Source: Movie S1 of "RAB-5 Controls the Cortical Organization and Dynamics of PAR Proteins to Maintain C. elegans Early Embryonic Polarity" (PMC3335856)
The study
The authors deplete endocytic regulators such as the small GTPase RAB-5 by RNAi in early C. elegans embryos, and image fluorescently tagged polarity, endocytic and actin markers to test whether these regulators act in antero-posterior polarity.

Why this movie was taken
It is part of the basic description of untreated embryos, for comparison with a later phase (polarity maintenance) and with RNAi embryos. One wild-type embryo expresses PAR-6::GFP (shown in grey; brighter means more tagged PAR-6, an anterior PAR polarity protein). It is filmed during polarity establishment, when the embryo first sets up its antero-posterior axis. TIRF microscopy shows only fluorophores within about 200 nm of the coverslip, so the view is of the cell cortex, not the embryo's middle. Single panel, one channel, 60x objective; one image per second, 201 frames, played at 10 images per second. No clock or scale bar is visible in the frames supplied. The paper's figures place anterior to the left; this is not stated for the movie.

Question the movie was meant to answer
How is PAR-6 distributed at the cortex during this phase, and how, if at all, does its signal change over time?

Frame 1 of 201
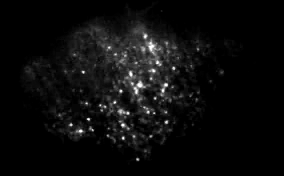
The cell is a C. elegans zygote setting up its antero-posterior axis. In other work, a cue from the sperm-derived centrosome weakens actomyosin contractility at the future posterior, and the cortex flows toward the anterior. The flow carries PAR-6, PAR-3 and the kinase PKC-3 with it, while PAR-2 and PAR-1 take over the vacated membrane. PAR-6 has no membrane anchor of its own: it is recruited to the cortex either in clusters with PAR-3 or in a more diffuse pool with CDC-42, and exchanges with cytoplasm. The study asks whether endocytic regulators such as RAB-5 influence this system, so this untreated embryo shows how cortical PAR-6 normally behaves.

At this moment PAR-6 is gathered into many discrete foci over a dim, uneven haze, rather than forming a continuous sheet. The foci range from single points to larger, brighter aggregates and short chains, separated by PAR-6-poor gaps, and probably represent multi-molecule PAR clusters; the marker alone cannot exclude vesicles under the membrane. They are densest over the middle of the visible cortex and sparser toward both ends. Because membrane curving or ruffling away from the coverslip also dims the signal, I would not yet draw a domain boundary or assign the poles. Directional movement of the foci would reveal flow.

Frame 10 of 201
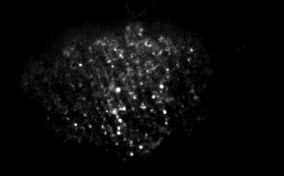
The cortex is now moving directionally and carrying PAR-6 with it, which supports flow. Individual foci keep their identity for many seconds and shift together toward the presumed anterior, if the movie follows the figures' orientation. A focus near the presumed posterior end travels farthest before fading, while a bright mid-cortex focus moves only slightly. Such unequal speeds suggest a converging, contracting cortex rather than simple sliding of the embryo, although some foci also move sideways, so rotation or ruffling may contribute.

PAR-6 clusters also change as they ride along. The mid-cortex focus brightened early and then stayed compact, whereas a large central aggregate dispersed within about two seconds and others broke into fainter patches. Several foci on one flank lined up into a chain, perhaps gathered along an actomyosin-rich fold; actin is not labelled here. PAR-6 also outlines a small rounded bulge at the cell margin, probably membrane ruffling against the coverslip. No PAR-6-free posterior domain is yet clear.

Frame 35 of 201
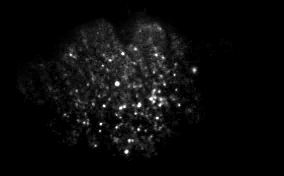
The cortex is moving in pulses rather than in one steady stream. For about 13 s central PAR-6 foci travel together toward the presumed anterior, then partly backtrack, while the outermost PAR-6 patch at the presumed posterior margin moves inward and stalls. Because that patch and foci on one flank do not swing back, whole-embryo rocking alone cannot explain the motion. A local actomyosin contraction probably pulled nearby cortex together; such pulses are known in this zygote, but myosin is not labelled here.

As the motion reverses, several PAR-6 foci gather into a cluster on the presumed posterior side of centre, within roughly 4–8 s, as expected if contraction packs them together, though new recruitment could contribute. Elsewhere, a loose group compacts into one lasting focus, while a neighbouring aggregate compacts and later splits. The margin also indents between two hazy, focus-poor lobes, consistent with ruffling. The outermost patch now marks the posterior limit of the foci and has advanced by roughly a tenth of the visible cortex's length, so the cortex behind it is probably starting to clear. PAR-6 still covers most of the rest, without a sharp domain boundary.

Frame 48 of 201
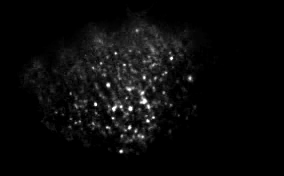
The cortex has resumed coordinated movement toward the presumed anterior after the earlier backtrack. The mid-cortex PAR-6 focus and its neighbours barely move for the first few seconds, then advance together, as expected for another actomyosin pulse. A focus on the presumed posterior flank brightens and moves inward faster than the mid-cortex foci, also drifting sideways, while the outermost patch moves mainly sideways. Such unequal motion argues for local deformation, not just embryo drift.

The gathered PAR-6 cluster compacts into a single bright body within about 6 s, then becomes lobed and stretches into a short chain. Packing by contraction followed by shear or relaxation could explain this; rapid disassembly is less likely because its parts remain bright. Behind it, PAR-6 foci are thinning on the presumed posterior flank, perhaps an early sign of clearing, although cortex lifting from the coverslip would look similar. The marginal indentation largely flattens, consistent with a relaxing ruffle.

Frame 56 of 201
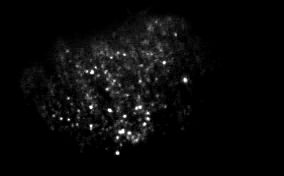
The cortex keeps creeping toward the presumed anterior while individual PAR-6 clusters turn over. A focus on the presumed posterior flank moves farther than a bright focus ahead of it, which hardly advances, so the cortex between them is still being compressed. Most foci also share a sideways drift, so slight rotation or shifting of the embryo may contribute.

One loose PAR-6 patch compacts into a bright focus within about 4 s, then nearly vanishes by the end; the slow focus dims too. Dispersal or exchange with cytoplasm could explain this, as could membrane moving away from the coverslip. The lobed cluster, by contrast, separates into foci that join neighbours in an arc, supporting shear or relaxation.

Outside that arc PAR-6 foci remain sparse. The outermost patch persists, but it also creeps anteriorly, so the posterior limit of the foci is still retreating and clearing is probably under way. Transient oblique streaks and a newly visible marginal shoulder with foci probably reflect continued ruffling.

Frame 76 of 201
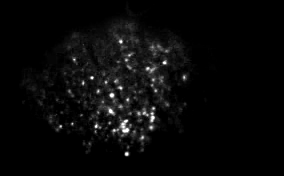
Another pulse appears to run and relax in these 20 s, while the cortex also compresses across the embryo's width. For about 8 s foci on the presumed posterior flank edge toward the anterior, while those nearer the anterior already turn back halfway through; then nearly all foci drift back. Because much of this return is shared, whole-embryo shift could contribute, but rigid motion cannot explain everything: mid-cortex foci advance sideways toward a PAR-6 cluster near one flank that barely moves sideways.

There, a separate focus approaches the cluster over roughly 10 s, and the group then holds as distinct, closely packed foci. Actomyosin contraction could gather pre-existing clusters this way without fusing them. Nearby, one focus breaks into fainter points and a bright compact body returns there within about 10 s, so cluster assembly looks reversible, although re-gathering and new recruitment look alike.

The opposite margin rounds into a hazy, focus-poor dome, probably through ruffling. The outermost posterior patch advances and then slips back by about the same amount, so the posterior limit of PAR-6 gains little net ground during this pulse but keeps its earlier advance.

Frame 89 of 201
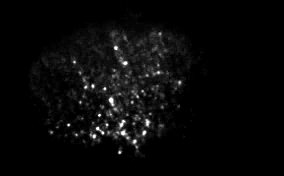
The cortex finishes its backward drift, then makes another anterior-directed pulse while still compressing across the embryo's width. For about 7 s PAR-6 foci barely advance along the long axis, at first slipping slightly toward the posterior. Then, over the last 4–6 s, nearly all move toward the presumed anterior, those near the flank cluster fastest. Foci on the far side also shift widthwise much more than the cluster, so rigid embryo drift cannot explain the whole motion; local actomyosin contraction probably does.

PAR-6 clusters respond differently. The crowded flank cluster loosens into separate bright foci, supporting gathering without fusion. A bright neighbouring focus dims and breaks into faint patches within about 4 s, whereas the mid-cortex focus stretches and survives. Several foci brighten anterior to the cluster, through packing, recruitment or closer coverslip contact.

Oblique dark creases appear briefly and the marginal dome subsides, consistent with transient ruffling. PAR-6 is sparse posteriorly, and the outer patch, though still bright, moves anteriorly with the pulse, so the posterior limit of PAR-6 resumes its retreat.

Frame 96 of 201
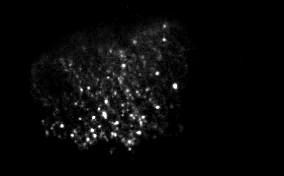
The cortex is still advancing toward the presumed anterior, and almost all of it moves together. PAR-6 foci from the crowded flank to the far side travel forward by similar distances over these 7 s, with those on the PAR-6-rich flank only slightly ahead. Such broad, shared motion fits the main stroke of a pulse; embryo drift or slight rotation could add to it, and local contraction near the crowded flank would explain its small lead.

PAR-6 clusters keep remodelling during transport. A faint patch behind the mid-cortex body becomes bright within about a second and persists, more likely by packing or closer coverslip contact than by slow recruitment. Nearby, two close foci merge into a short bar while a neighbour splits.

On the presumed posterior side, the outermost patch smears, then within about 2 s becomes a bright compact focus, and another focus there also brightens. The patch advances with the rest, so the posterior limit of PAR-6 retreats even as clusters there condense. Meanwhile the opposite margin indents sharply between two lobes and a focus-poor hollow darkens near the presumed anterior, probably renewed ruffling lifting membrane from the coverslip.

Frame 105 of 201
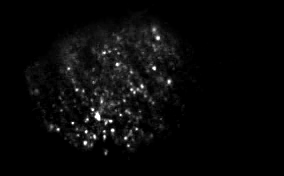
The cortex and its contact with the coverslip now turn slightly while PAR-6 foci keep moving toward the presumed anterior. Foci at the two ends drift widthwise in opposite directions, and the visible footprint also shifts anteriorly, so rotation explains more of the motion here than in earlier pulses. It does not explain all of it: the large PAR-6 body gains on foci ahead of it, then slows after about 5 s, while the outermost patch keeps advancing. That fits local compression, probably by actomyosin contraction.

The large body and its companion focus persist throughout, whereas nearby assemblies are short-lived. Presumed-posterior foci line up in an oblique chain for a few seconds, perhaps along a membrane ridge; its outer end then dims and the rest loosens into a group. A neighbouring short bar fades within about 2 s. PAR-6 thins on the posterior side of the crowded flank, through dispersal or membrane lifting. With the outermost patch still advancing, the strip of PAR-6-poor cortex behind it widens, although bright foci remain between the patch and mid-cortex. The sharp marginal indentation fills with haze, consistent with ruffle relaxation.

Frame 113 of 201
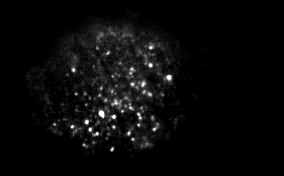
The cortex now converges on its middle instead of streaming anteriorly. PAR-6 foci on the presumed anterior side, including the large body, stay nearly still for about 4 s and then slip back toward the posterior. Foci on the posterior flank still edge forward, while the outermost patch halts along the axis. The widthwise drift again suggests slight rotation, but rotation cannot bring together foci at the same level across the embryo, so the cortex between them is shortening. A mid-cortex actomyosin contraction probably pulls from both sides, although relaxation nearer the anterior could add to the return.

Where the two sides meet, a hazy area gains a crowded group of small PAR-6 foci within about 3 s, as packing would predict. Beside the large body, a faded, ragged patch becomes one compact focus at the same time, while a small neighbour dims. The oblique posterior chain briefly sharpens, then separates into distinct foci. The outermost patch brightens as it halts, so the retreat of PAR-6 from the posterior pauses here without reversing.

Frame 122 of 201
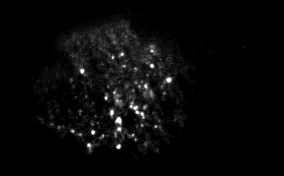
The mid-cortex contraction now draws mainly on the presumed anterior side. PAR-6 foci there move toward the posterior, the large body farthest, while the outermost posterior patch hardly moves along the axis. This unequal motion rules out simple embryo drift and fits a local actomyosin pulse, though slackening of the anterior cortex could contribute.

The large body closes roughly half the gap to its companion without fusing. It shrinks and dims over about 6 s, then brightens as an elongated focus. The companion meanwhile takes in a small neighbour and becomes the brighter body, so cluster size is not fixed. Farther posterior, separate foci draw into an oblique arc over the last few seconds, as packing predicts, but the previously crowded group loosens into haze. Focus-poor cortex widens anteriorly, through transport, dispersal or membrane lifting.

Transient oblique streaks and a new marginal notch suggest ruffling. With posterior foci persisting and anterior foci backtracking, this interval shows no net anterior clearing.

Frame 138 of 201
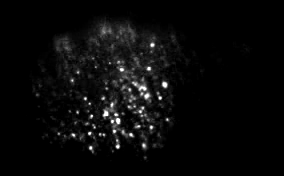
The mid-cortex contraction relaxes and the cortex turns back toward the presumed anterior. For about 5–8 s, PAR-6 foci hold position or slip slightly posteriorly; then nearly all advance, the outermost patch included. Shared motion allows some embryo drift, but the large body outruns its companion and reopens the gap between them, so that cortex stretches after its earlier convergence. Far-flank foci also keep shifting toward the crowded flank, mostly in the first 8 s, so widthwise compression continues.

PAR-6 clusters follow this cycle. The oblique arc packs into a short bar within about 3 s, then separates into dimmer foci as packing relaxes. A hazy patch on the posterior side condenses equally fast into a focus that persists, and small foci crowd near it by the end.

The hazy margin splits into lobes after brief oblique streaks, fitting renewed ruffling. The visible posterior edge retreats, through cortical flow or membrane lifting; bright PAR-6 foci behind mid-cortex still argue against completed clearing.

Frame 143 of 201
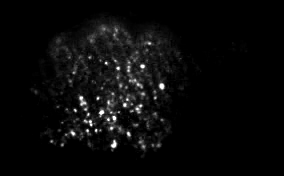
The cortex keeps flowing toward the presumed anterior, and PAR-6 assemblies are loosening behind mid-cortex while new groups tighten ahead. Nearly all foci advance over these 5 s, so some embryo drift is possible. However, one posterior-flank focus travels about twice as far as the outermost patch, so the cortex is still deforming. The large body and its companion now advance together, suggesting that the stretch between them has eased.

The posterior bar and the focus beside it, which I had called persistent, break into faint points mainly within about 2 s. Dispersal or membrane lifting would fit, and transport alone would not. Meanwhile, anterior to mid-cortex, two foci close up into a bright short chain, and on the crowded flank a small focus joins a larger one, as packing predicts.

Several posterior foci fade, strengthening the impression of thinning, but the outermost patch stays bright. The lobed, hazy margin spreads again, so changing coverslip contact remains a competing explanation for this loss.

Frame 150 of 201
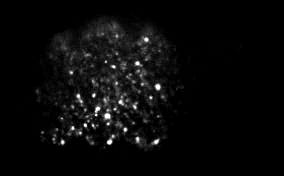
The cortex is still advancing toward the presumed anterior, but its leading part resists, so it is compressing again. Mid-cortex PAR-6 foci and the outermost posterior patch move forward, while an anterior focus on the crowded flank barely advances. Foci along that flank also shift toward the opposite flank while the outermost patch hardly moves widthwise. Unequal motion fits local actomyosin contraction, although some rotation or drift remains possible.

PAR-6 assemblies respond unequally. Behind mid-cortex bodies ahead of them, two neighbouring foci become a short bar within about 4 s and then a compact bright body, as packing predicts; the body just ahead sheds small foci and shrinks. On the crowded flank, the small focus I described as joining a larger one separates again, so it had probably only pressed against it.

Loose foci dim across the posterior part of the crowded flank, yet a bright elongated focus condenses at its margin within about 4 s. PAR-6 is thus concentrating into fewer assemblies there, through packing, exchange or changing coverslip contact, without completed clearing.

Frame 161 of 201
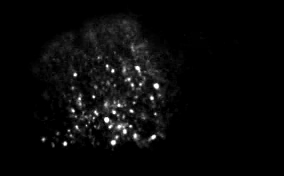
The cortex now stops advancing and converges again, this time near the crowded flank, just behind the compact PAR-6 body. Anterior foci slip toward the posterior, while foci at the posterior corner of that flank edge forward and inward, mostly in the first 7 s. Mid-cortex and far-flank foci then shift toward the crowded flank over the last 6 s. Rotation may contribute, but it cannot bring both sides together; a local actomyosin contraction probably does.

Where they meet, a hazy patch becomes streaky and then a crowded group of bright foci within about 4 s, as packing predicts, though recruitment is possible. The compact body survives, but its neighbour briefly lengthens into a bar and splits. Between mid-cortex and the far flank, scattered foci align in a short chain, then separate.

The far flank is now broadly hazy and nearly focus-free, and its marginal focus has gone, through transport, dispersal or membrane lifting. This depletion lies across the embryo's width, so it is separate from posterior clearing. The outermost posterior patch barely moves, so the posterior limit of PAR-6 holds its place while the cortex converges.

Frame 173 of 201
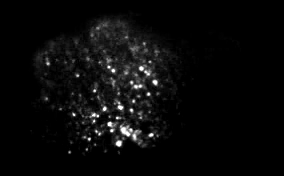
The contraction near the crowded flank keeps gathering cortex. The compact body and foci anterior to it slip toward the posterior while the posterior-corner focus creeps forward; the outermost patch barely moves along the axis. Embryo drift alone cannot produce these opposing motions, so local actomyosin shortening remains likely.

Between them, the hazy PAR-6 group stays loose for about 8 s, then tightens within about 2 s into an oblique row of bright bodies that quickly smears at its posterior end. Packing fits, but the compact body brightens simultaneously, so closer coverslip contact may contribute. In mid-cortex, a short bar becomes one body and then looks lobed again. Posteriorly, foci lengthen, split and regroup.

At the anterior corner of the crowded flank, two bright foci fade, whereas PAR-6 foci reappear across the far flank, one lasting about 10 s. The earlier far-flank depletion was therefore at least partly reversible, probably involving membrane lifting. Posterior foci persist; no net clearing is evident.

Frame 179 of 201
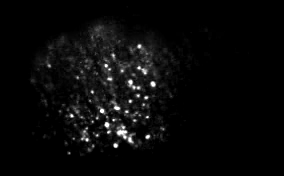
The convergence near the crowded flank gives way to another anterior-directed movement. Most mid-cortex PAR-6 foci and the compact body advance little for 3 s, then move clearly forward over the last 3 s, while the outermost posterior patch creeps along more steadily. Foci at the anterior margin barely advance, and one on the far side slips slightly back, so embryo drift alone is insufficient and the cortex between is probably shortening by actomyosin contraction.

As the earlier contraction eases, the oblique row of PAR-6 bodies on the crowded flank loosens into smaller bright foci, again suggesting reversible packing. Posterior to mid-cortex, a neighbouring trio crowds together within about a second, then reopens after a few seconds, leaving one focus brighter than before; the lasting gain could reflect recruitment, redistribution or closer coverslip contact.

A PAR-6 focus also condenses on the posterior far flank and persists to the end, while another nearer the dome fades after a few seconds. The patch's advance is small in these 6 s, but it moves the posterior limit of PAR-6 forward again after the pause.

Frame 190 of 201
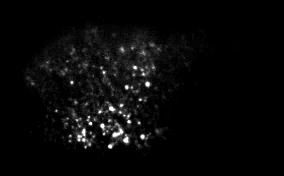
The cortex keeps moving toward the presumed anterior, with compression shifting to the leading part of the crowded flank. The outermost posterior patch and the compact body advance steadily, while an anterior far-flank focus hardly moves for about 6 s and then catches up. The visible footprint also shifts forward, so embryo drift may contribute, but foci at the anterior end of the crowded flank advance less than those behind them, as expected for local actomyosin contraction.

There, a hazy PAR-6 group sharpens within about 6 s into several bright foci that persist, consistent with packing, recruitment or closer coverslip contact. The oblique row meanwhile separates into a hooked assembly and a body formed from two abutting foci. In the posterior trio, two foci join into a short bar for a few seconds, then part.

The posterior far-flank focus I called persistent fades, returns and fades again as the marginal dome flattens, favouring changing membrane contact. The outermost patch stays bright while it advances, so the posterior limit of PAR-6 retreats with the flow and the focus-poor cortex behind it widens.

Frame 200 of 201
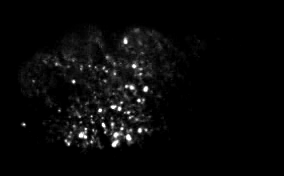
The cortex now converges from both ends and across its width. Most PAR-6 foci on the presumed anterior side drift posteriorly while those behind mid-cortex edge anteriorly; the outermost patch also moves toward the crowded flank as foci there move inward, fastest in the middle few seconds. Rigid drift cannot produce this, so another actomyosin contraction is probably shortening the cortex, with myosin unseen.

The anterior crowded group packs into one bright, lobed body within about 5–7 s, so the foci I called persistent did not stay separate. The hooked assembly first loosens, regathers beside its neighbours, then separates into distinct bodies.

The far margin splits into rounded lobes, with a row of small PAR-6 foci appearing near their inner edge, fitting ruffling. An isolated focus appears beyond the anterior margin and stays nearly still, perhaps newly touching membrane or a polar body.

As filming ends, PAR-6 remains in mobile, reversibly packed clusters. The outermost patch, which marks their posterior limit, has been carried anteriorly by about two fifths of the originally visible length, leaving nearly focus-free cortex behind it. Pulsatile flow has therefore cleared much of the posterior, although bright foci still lie behind mid-cortex and polarization may not be finished.

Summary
In other work, actomyosin contraction in the zygote drives cortical flow that carries PAR clusters anteriorly. Here, PAR-6 begins as many small foci over a dim haze (0 s), and the foci move toward the presumed anterior in pulses. Anterior motion peaks near 45, 92, 140 and 178 s, with partial backtracks between, so the rhythm is about 45 s; myosin and flow pulses of roughly 30 s are known in this zygote (PMC5354522). Neighbouring foci move unequally or oppositely, notably near 112 s and 160–172 s, so the cortex deforms; myosin probably drives this, unseen. Clusters pack within seconds and often loosen again.

Net transport wins over the backtracks. The outermost posterior patch, followed almost throughout, travels anteriorly by about two fifths of the initially visible length, while more anterior foci move much less. Spacing along the axis therefore shrinks, by about a fifth in the first minute and a third in the last 100 s. PAR-6 signal in the posterior-most strip falls by more than 90%, while mid-cortex loses about a fifth, so bleaching is not the main cause. The anterior edge fluctuates without a lasting anterior shift, which argues against embryo drift. Membrane lifting could still exaggerate the loss.

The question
Largely answered. Cortical PAR-6 is distributed as discrete foci of very unequal brightness over a weak haze, not as a uniform sheet (frame 1). It changes by pulsed anterior flow and compression: frames 1, 76, 113, 161 and 200 show the focus-rich area retreating from the posterior, quickest early and then stepwise. Polarization is in progress, with foci still behind mid-cortex at the end. The authors' maintenance-phase movie of a wild-type embryo keeps a PAR-6-rich left part and shows neither sustained anterior drift nor this rhythm, which supports the orientation and ties the flow to establishment. The movie does not show a sharp domain boundary or total cortical PAR-6, because membrane contact changes. It also cannot separate transport from exchange with cytoplasm, or clusters from vesicles.

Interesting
PAR-6 foci brighten as the domain shrinks. Their number falls only in step with the visible area, so their density stays near constant, but very bright foci roughly double. Brightening is therefore general, not a takeover by a few large bodies. Clusters may grow by recruitment as well as packing; closer coverslip contact is also possible. Many foci can be followed for over 100 s, and stable membrane association is what lets flow carry PAR-3 across the cell (PMC10238861). Single-cluster tracking with labelled PAR-3 and myosin, plus FRAP, would separate these.

Ruffling lobes along the far flank carry mostly PAR-6 haze with few foci (frames 161, 200). Diffuse PAR-6, perhaps associated with CDC-42, may enter bulging membrane while clusters stay with contractile cortex. Confidence is low: folds and protrusions also enrich plain membrane markers (PMC5563072), and weak contact would look similar. Imaging with a membrane marker, PAR-3 and CDC-42 would test it.

Foci also shift widthwise. In the last 100 s those near the posterior drift toward the far flank while anterior far-flank foci drift toward the crowded flank; in the first minute the pattern was reversed. Chiral counter-rotation of the two halves is known during polarizing flow (PMC4269833), but its handedness should be constant, so embryo rolling or local contractions may dominate here. Tracking foci against yolk granules and eggshell landmarks, with and without myosin depletion, would distinguish them.

